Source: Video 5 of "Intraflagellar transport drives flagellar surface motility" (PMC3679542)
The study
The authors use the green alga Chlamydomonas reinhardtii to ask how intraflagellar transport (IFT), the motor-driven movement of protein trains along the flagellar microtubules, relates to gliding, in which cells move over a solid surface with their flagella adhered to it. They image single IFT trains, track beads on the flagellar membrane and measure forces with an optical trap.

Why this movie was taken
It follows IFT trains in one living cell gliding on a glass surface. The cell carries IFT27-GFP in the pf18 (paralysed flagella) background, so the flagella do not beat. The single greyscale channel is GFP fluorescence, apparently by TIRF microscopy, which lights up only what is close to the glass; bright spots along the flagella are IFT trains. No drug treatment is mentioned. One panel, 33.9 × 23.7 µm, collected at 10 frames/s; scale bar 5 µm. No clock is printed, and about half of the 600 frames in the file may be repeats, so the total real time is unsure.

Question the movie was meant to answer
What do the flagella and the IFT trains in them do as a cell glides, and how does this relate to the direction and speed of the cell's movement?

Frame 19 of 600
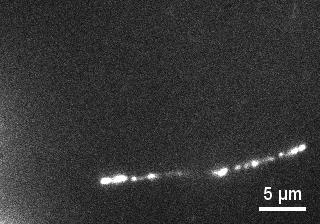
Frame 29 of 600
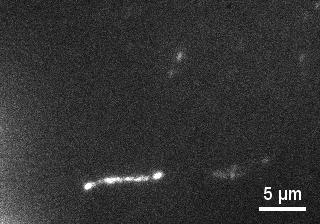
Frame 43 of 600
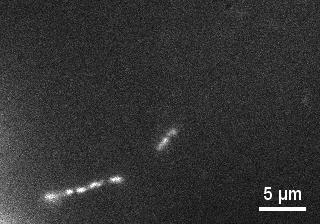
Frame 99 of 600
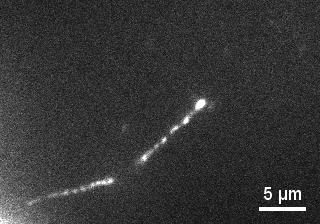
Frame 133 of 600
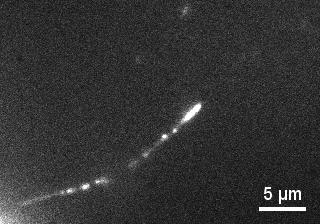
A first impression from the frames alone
Each of the four glide starts comes with concentrated IFT27-GFP at the base of the future trailing flagellum. Seen: a nearly static basal cluster in frames 18–19, just before the glide at about frame 22. A baseward cluster reaches the old leader's base around 173–181, as the reversal starts at about 176. The trailing base changes from faint at 342 to bright at 359–367 as movement starts at about 350. It changes from faint at 581 to bright at 595–599 around the 587–595 glide. Inference: trains letting go of the glass in one flagellum return to its base, so resistance there collapses and the other flagellum wins. The start of a glide could then be a release event in the trailer rather than new pulling in the leader. Caveats: basal brightness also occurs without prompt gliding (for example frame 154), the third and fourth brightenings may follow movement onset, and the base settling closer to the glass would look similar.

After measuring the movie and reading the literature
Trailing flagellum's base brightens after gliding starts
In three of four glides of one algal cell, the base of the flagellum left behind lit up with transport cargo as or just after movement began, so this looks more like a result of the glide than its trigger, though the cause was not tested.

The tests that would settle cause (a height marker, many cells, fast dynein inhibition) cannot be run on these files. What follows is timing in one cell.

A gliding Chlamydomonas cell pulls itself toward one flagellum and drags the other. The first reader saw bright IFT27-GFP at the base of the future trailing flagellum at four starts, and proposed that trains letting go there trigger the glide.

The brightening is real but mostly too late for a trigger. The movie has no repeated frames and matches the paper's 60 s kymograph. Starts are near frames 22, 177, 351 and 588-591. In 1 of 4 glides, the first, the base brightens about a second before. In 3 of 4 it crosses threshold after or level with movement, at 179, 357 and 590. Before those three, brightness is ordinary or low; over the following second it is in the top 14% of windows, although in the first half second only glide 2 stands out. Two of five such flashes have no glide start, and Video 2B's glide shows dimming instead (0 of 1).

Release predicts more baseward trains beforehand and a trailing tip that moves first. Flux shows no consistent excess. The trailing tip is first in glide 3, which favours release; the leading tip is first in glide 1; both move within a frame or so in glide 2; glide 4 cannot be judged. In glide 1 the basal cluster stays nearly fixed on the glass while the axoneme slides past, and in Video 2B a stationary trailer spot persists through much of the glide. These look held, not released.

The paper assigns glide 1 to lifting and glides 2 and 3 to paused trains in the leader. Glide 2 fits: a fixed bright patch in the leader, and movement ends when the base reaches it. My crude measure of stationary signal was larger in the leader in only 1 of 4 glides; it includes resting tips and saturation, so it neither confirms nor refutes the paper, but I cannot claim to have reproduced its leader-side cause.

What lights the base is inferred. Baseward tracks enter and outward tracks leave in glides 2 and 3, suggesting turnaround. The whole basal zone also brightens and bends, suggesting height or shape change, yet its edge moves tipward, unlike simple settling.

An apparent mid-flagellum turn 0.3-0.4 s before glide 2, very rare in this strain, may be crossing trains. The result is a minor, unexplained accompaniment of known gliding in one cell, not a new trigger.

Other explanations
1. Release in the trailer triggers the glide (first reader), about 12%.
For: brightening first in glide 1 (1 of 4). Trailing tip moves before and further than the leading tip in glide 3 (+10.5 against +4.9 px at 359; 1 of 3 testable glides in this movie); in glide 4 it moves 8.5 px while the leading tip, at the image edge, seems fixed (not testable). In glide 2 a bright outward train gives way to a base-bound one at about 172-174, 3-4 frames before onset. Baseward flux 0.5 s before onset is fairly high in glide 2 (percentile 84-89).
Against: no consistent pre-onset excess. Straight-line flux at 3-6 um before onset: 85, 68, 13 (0.5 s) and 76, 58, 8 (1 s). Leader tip first in glide 1, both within about a frame by eye in glide 2. In glide 1 the basal cluster stays almost lab-static while the axoneme slides past: held, not released. In Video 2B a lab-static spot in the trailer (x=262) persists to about frame 95, until the tip passes, and both tips move together.

2. Pure TIRF height or shape artefact, about 23%.
For: floor rise across the zone, bending.
Against: discrete baseward tracks; base edge moves tipward. Cannot be excluded without a non-IFT marker.

3. Coincidence, about 5%. 3 of 5 episodes start within 10 frames of an onset, but the choice was post hoc, in one cell.

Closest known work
Nearest opened: PMC3679542 (source). Same movie and kymograph; explains direction by lifting or leader-side pausing, and says gliding stops when paused trains resume movement or reach the cell body. Left as new: only that the trailer's base brightens with or after onset in 3 of 4 glides of this cell.
PMC5662288 (opened by keyword): same pf18 IFT27-GFP strain; trains reverse at tip and base, and pausing or reversal before the tip is 'very rare'; 2.1 and 3.0 um/s; no gliding link in the passages read.
PMC5451262 (abstract only): IFT-B from retrograde trains re-enters the basal pool and is partly reused; fits basal turnaround, not about gliding.
PMC12021028, PMC7759384 (abstracts only): FMG1B and N-glycans in adhesion.
Seven searches found no report of the brightening.

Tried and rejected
Fourier split: baseward flux after onset at percentiles 96, 89, 99 and before at 75, 25, 70 (10 frames). It wraps at the movie end and can mix in the brightening itself. A straight-line detector that responded to a synthetic baseward train (0.79 against 0.26 for the wrong direction) gave 80, 92, 18 after onset at 3-6 um, and the other (right, leading) flagellum gave 92, 54, 72, so no trailer-specific flux rise is claimed.

Left-tip automatic tracks in glide 2 failed in the cell-body haze (constant x=15; artificial jump); guide nodes and eye were used. Scale-bar pixels captured the trace in glide 1 after lifting and were blanked. The apparent mid-flagellum reversal at 172-174 could be two trains crossing.

